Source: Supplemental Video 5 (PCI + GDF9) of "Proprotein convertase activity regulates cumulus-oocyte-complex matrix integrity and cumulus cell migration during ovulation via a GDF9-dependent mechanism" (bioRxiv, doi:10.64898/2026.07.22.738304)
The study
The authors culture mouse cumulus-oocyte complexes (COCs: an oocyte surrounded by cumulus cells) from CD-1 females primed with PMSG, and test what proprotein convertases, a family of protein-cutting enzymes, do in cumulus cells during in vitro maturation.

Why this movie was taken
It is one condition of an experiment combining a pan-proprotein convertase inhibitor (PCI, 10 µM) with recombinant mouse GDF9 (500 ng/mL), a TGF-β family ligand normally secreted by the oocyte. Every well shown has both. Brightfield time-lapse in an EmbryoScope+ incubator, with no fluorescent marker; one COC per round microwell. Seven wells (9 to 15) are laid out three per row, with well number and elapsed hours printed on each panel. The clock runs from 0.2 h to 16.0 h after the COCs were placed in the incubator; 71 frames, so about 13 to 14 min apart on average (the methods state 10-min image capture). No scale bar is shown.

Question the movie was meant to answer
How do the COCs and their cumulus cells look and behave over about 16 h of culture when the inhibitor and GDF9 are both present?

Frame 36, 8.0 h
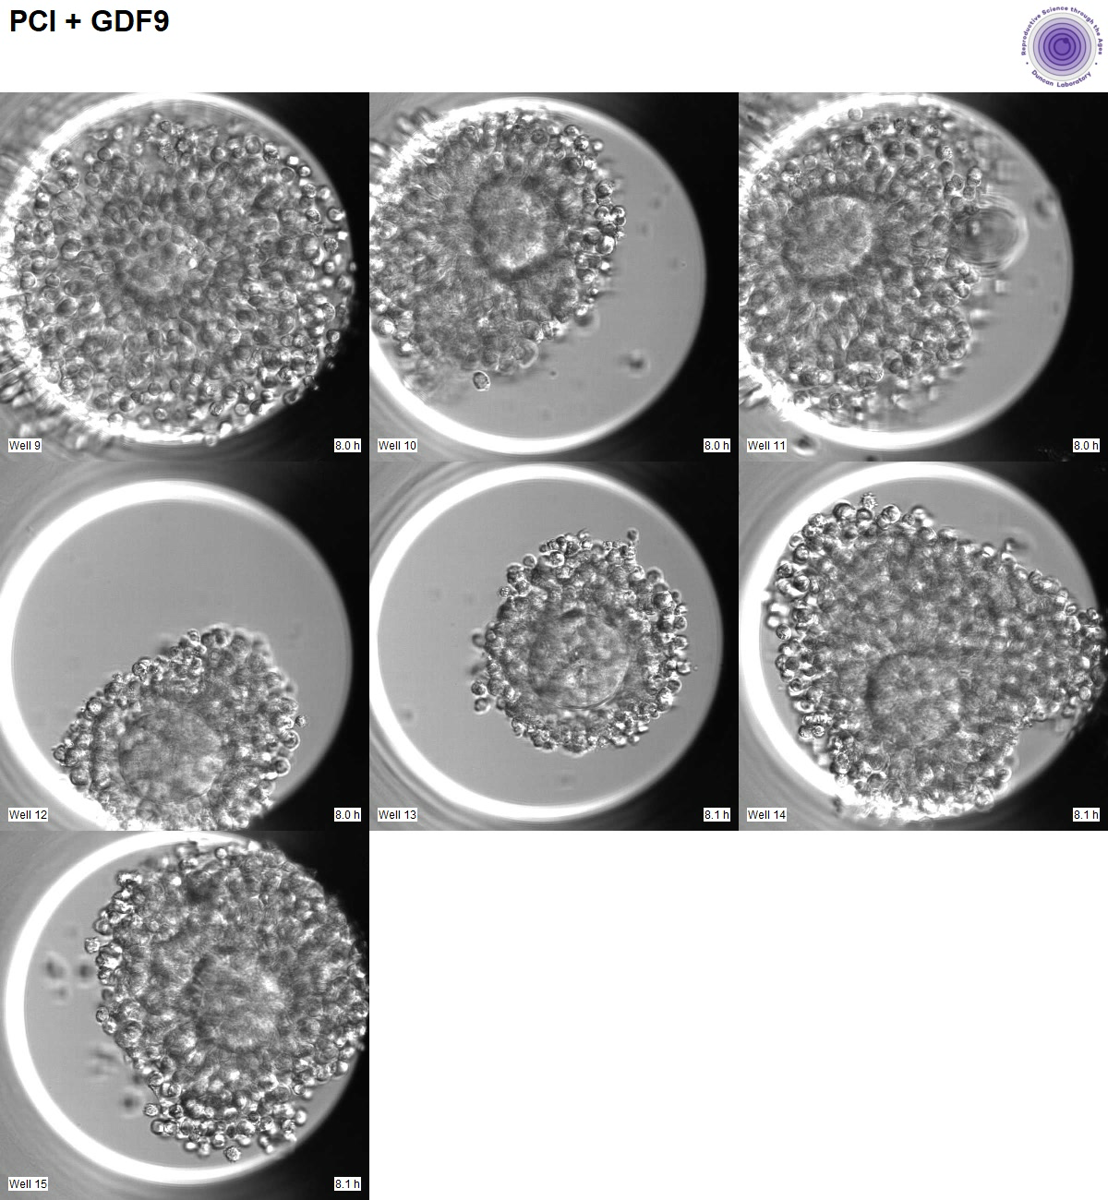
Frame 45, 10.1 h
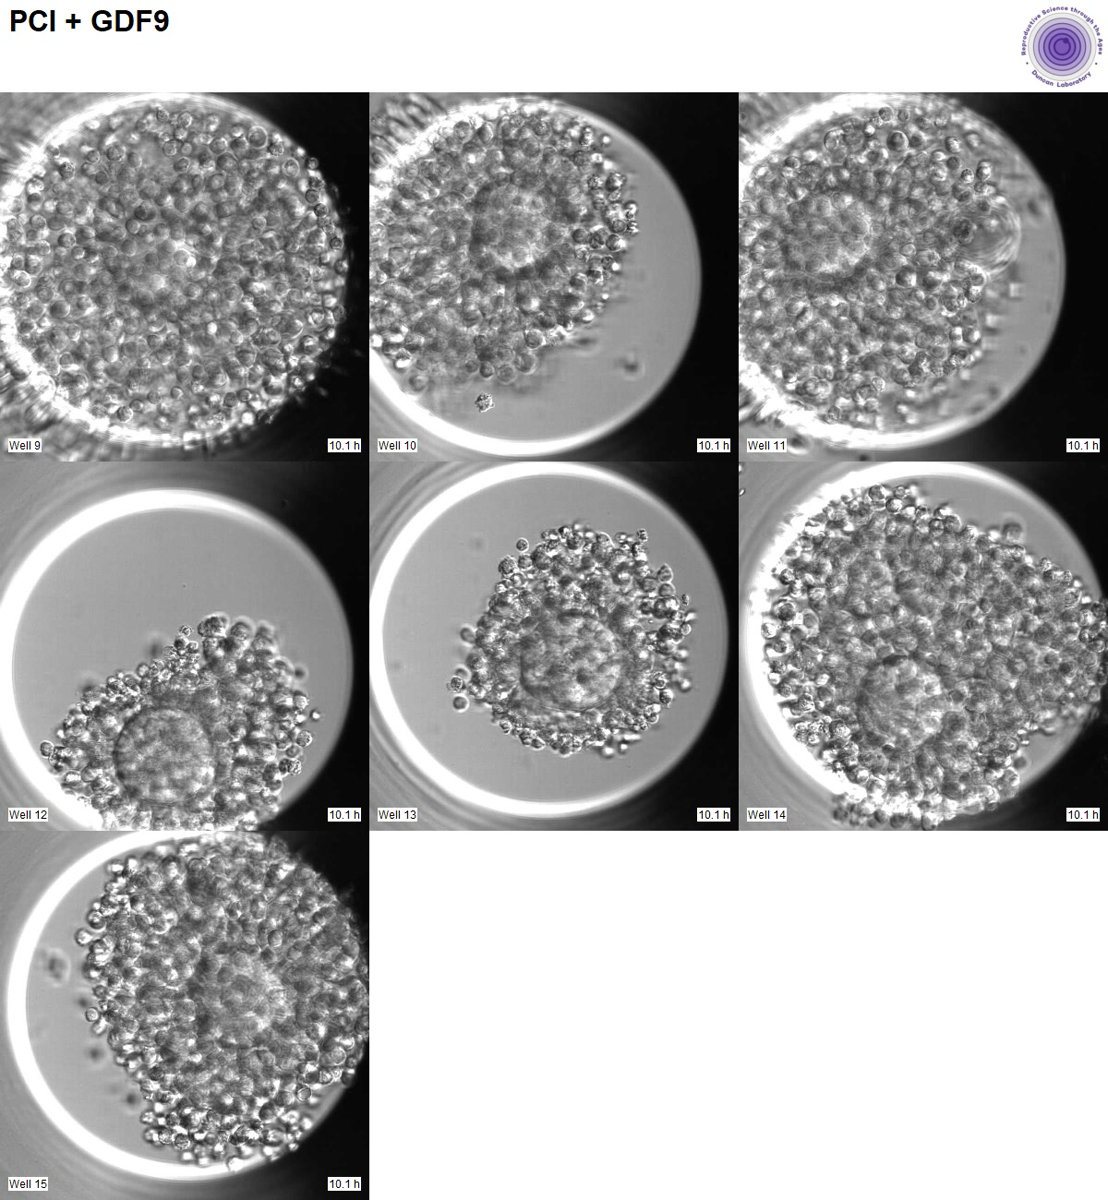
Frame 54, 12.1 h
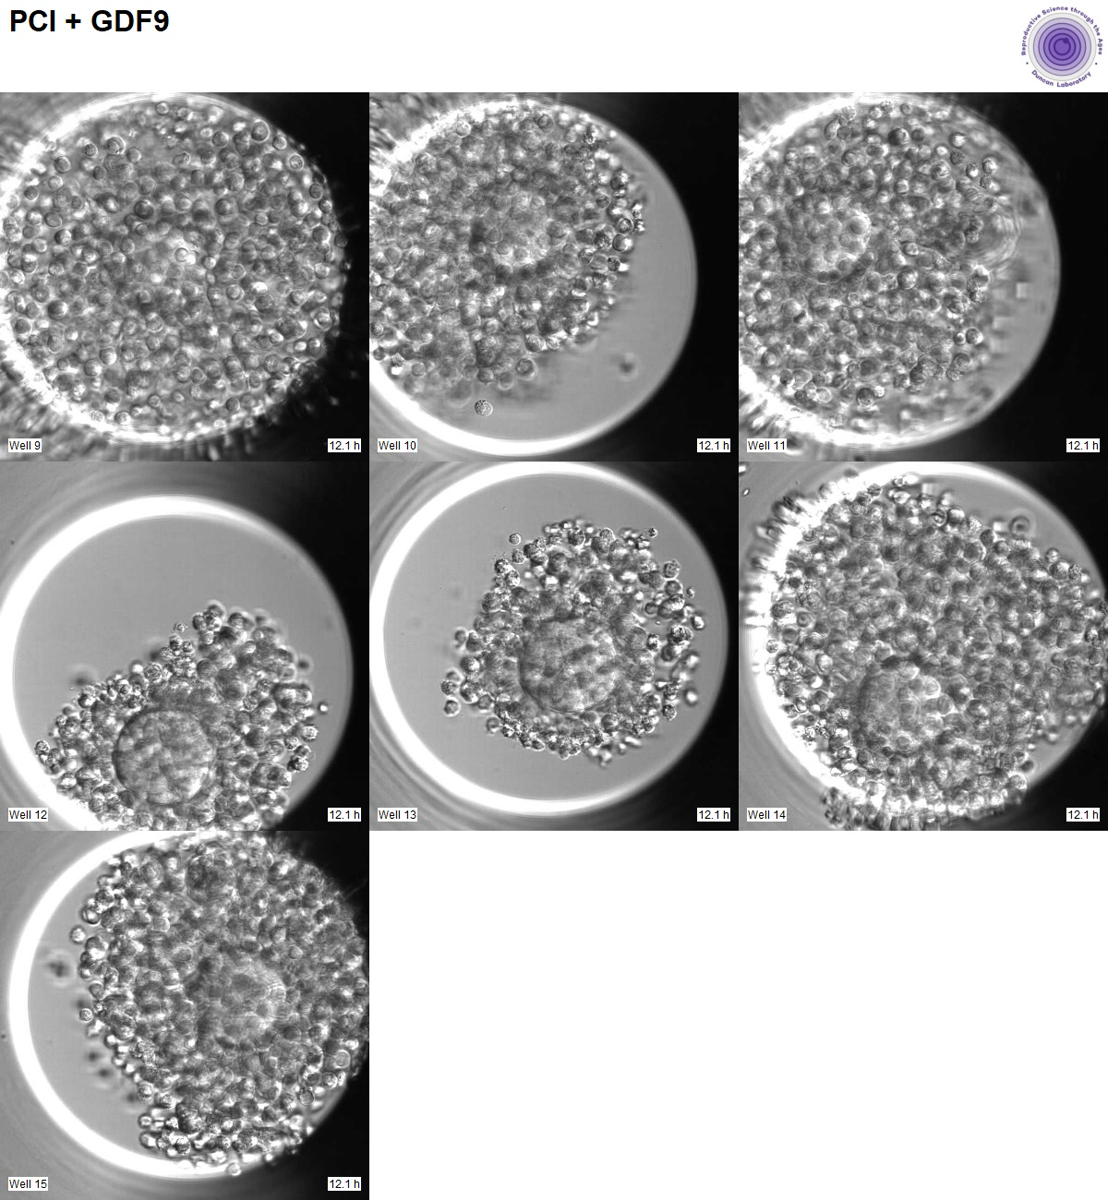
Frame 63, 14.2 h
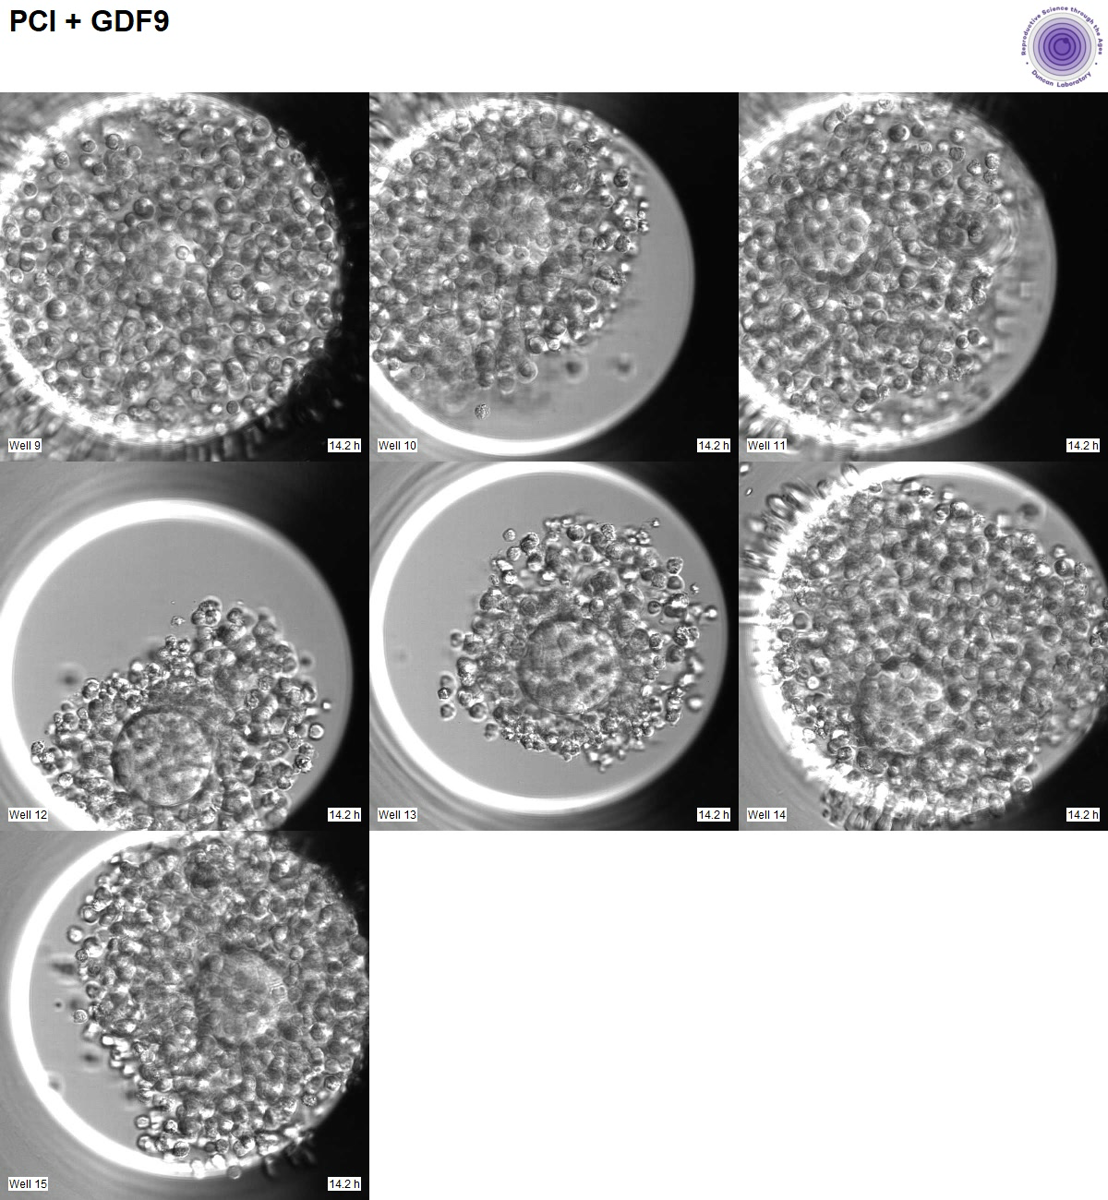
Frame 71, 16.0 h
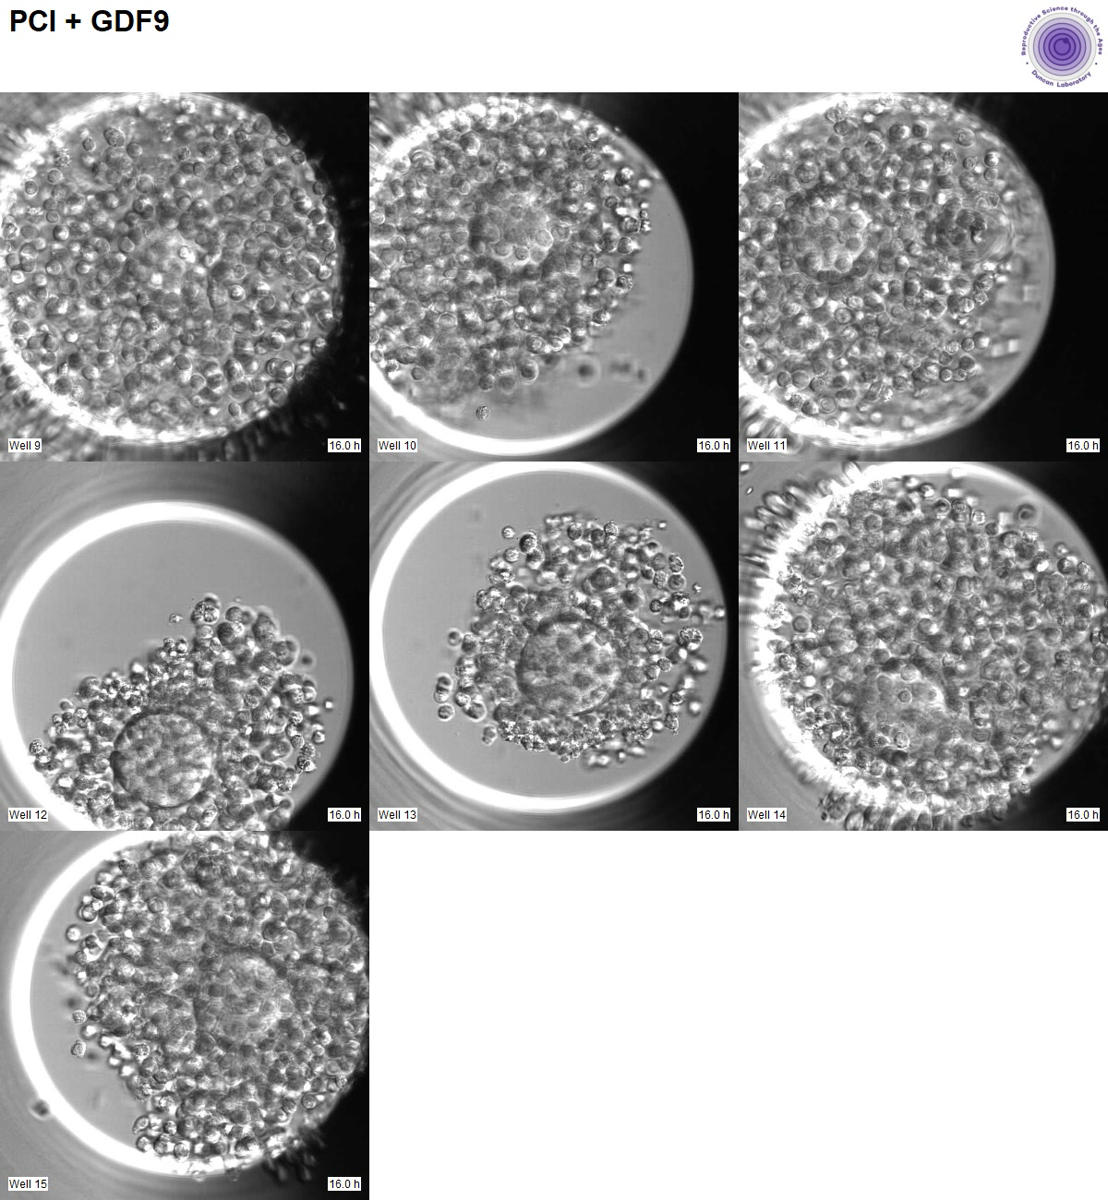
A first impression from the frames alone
Expanded cumulus masses stay coherent through the interval when inhibitor-only complexes disperse. Seen here: from about 12 to 16 h the five broad masses hold their outlines and cell spacing, and the floor beside wells 10 and 15 stays nearly bare. According to the earlier notes, inhibitor-only complexes expand similarly until about 12 h, then lose cells across the floor in every well. Inference: convertase activity may be needed to keep the matrix cohesive rather than to start swelling, and mature GDF9 may substitute for that late function. GDF9 might sustain hyaluronan synthesis, supply cross-linking proteins, or restrain proteases or cell migration. The late timing is not explained by the background.

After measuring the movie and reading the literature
GDF9 stops inhibitor-treated cumulus from falling apart late
Mouse egg complexes given a proprotein convertase inhibitor shed their surrounding cells across the well from about 12 to 15 hours, and none of the seven complexes also given GDF9 did so by 16 hours, which is the source paper's own conclusion.

The cumulus mass must swell and then stay together. The first reader noticed that complexes given a convertase inhibitor plus GDF9 stay together from 12 to 16 h, while those given inhibitor alone reportedly scatter. Both halves are correct for the wells shown.

By eye, inhibitor-only masses hold an outline until about 12 h, then loose, partly defocused cells cover the floor. None of the seven GDF9-supplemented wells does this.

The counts agree. A sustained late rise in motion occurs in 8 of 8 inhibitor-only wells and 0 of 7 with GDF9, at a median of 13.7 h; in the second inhibitor movie it is 16 of 16, and 0 of 32 wells in three uninhibited movies. Changing the cut-off leaves GDF9 at 0 of 7 and inhibitor at 7-8 of 8. It does lower the second inhibitor movie to 11 of 16 at the strictest setting, and admits 1-2 control wells per movie at looser ones. A contrast-independent measure gives the same separation. Bare floor is mostly kept in 4 of 5 informative GDF9 wells, though well 11 loses half of its little. Early swelling is similar. The rescue itself rests on one movie here.

Cause was not tested by these movies. The reader's interpretation, that mature GDF9 makes up for lost convertase activity in keeping the matrix cohesive, is the authors' conclusion. They report complete rescue, cite this movie and plot post-transfer area in Fig 7F. The 12 h timing is in Fig 1D and Sup Fig 1. Weaker Has2, Ptx3 and TSG-6 and disorganised hyaluronan are in Fig 5.

Two parts remain unproven. First, that GDF9 acts late: inhibitor was present from the start, and Has2 and hyaluronan are lower by 4 h, so an early defect may simply show itself late. Second, that endogenous GDF9 is the missing substrate: adding GDF9 may bypass another. Delayed addition and a processing assay would decide; neither was found in the passages read.

My speed measurement of the dispersal front failed its control, so I do not distinguish bulk release from migration. A hint that rescued complexes are quieter than DMSO ones (p=0.009) does not hold firmly against DMSO plus GDF9 (p=0.07).

The nearest paper opened is the source itself; only per-well timing is added. Real, large, and already reported.

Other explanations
(1) Bypass: PCI blocks another substrate and added GDF9 compensates. For: the paper names other possible substrates (AMH, BMPs, metalloproteinases). Against: convertase site in pro-GDF9 and altered TGF-beta proteins. Not separated by any test seen; about 40%, overlapping the best explanation. (2) GDF9 only delays failure past 16 h. For: filming stops there. Against: motion falls to the end in 7/7 wells (ratios below 1) and complexes survive transfer. About 15%. (3) Altered migration or adhesion rather than matrix failure. For: the paper reports larger displacement, blebbing and adhesion changes. Against as sole cause: the floor of PCI well 6 fills within about an hour, which looks like bulk release; that is one well by eye, and my front-speed test failed, so this is weak. About 20%. (4) Focus, drift, contrast or geometry artefact. Against: shift-corrected, contrast-independent measure agrees. Wells 1-8 and 9-15 on the same clock suggest one slide (inference). Under 3%. (5) Poor complexes with little to disperse. For: wells 12 and 13 expand little. Against: 9, 11, 14 and 15 expand broadly and hold; PCI wells with little cover still disperse. Under 5%.

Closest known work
Nearest: PMC13419792, the source preprint (opened by its DOI): same observation and conclusion; it plots the end point after transfer, and what is left over here is only per-well timing and motion counts. PMC10652338 (opened, passages read): same EmbryoScope+ method, mouse matrix integrity lost with age with reduced hyaluronan, Ptx3 and Tnfaip6; no convertase inhibitor or GDF9 rescue in the passages read. PMC4397614 (opened, passages read): states GDF9 and BMP15 class factors are required for mouse expansion; no convertase inhibitor in those passages. PMC4215230, PMC4661386, PMC3507621 (search abstracts only, not opened): TSG-6, heavy-chain and PTX3 crosslinking of the cumulus matrix.

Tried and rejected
Dispersal-front speed: failed, since DMSO well 4 (1.77 um/min) and PCI+GDF9 well 10 (0.99) score like PCI wells (0-1.75), so it tracks clumps or debris; dropped. Coverage alone: rejected because full wells cannot show dispersal; motion does detect it in full wells (PCI well 5, Video 1 PCI wells 8 and 14). Brightness/contrast or drift as the source of the motion rise: tested by shift-corrected correlation and rejected. Over-stabilisation: left as weak, see novel case.

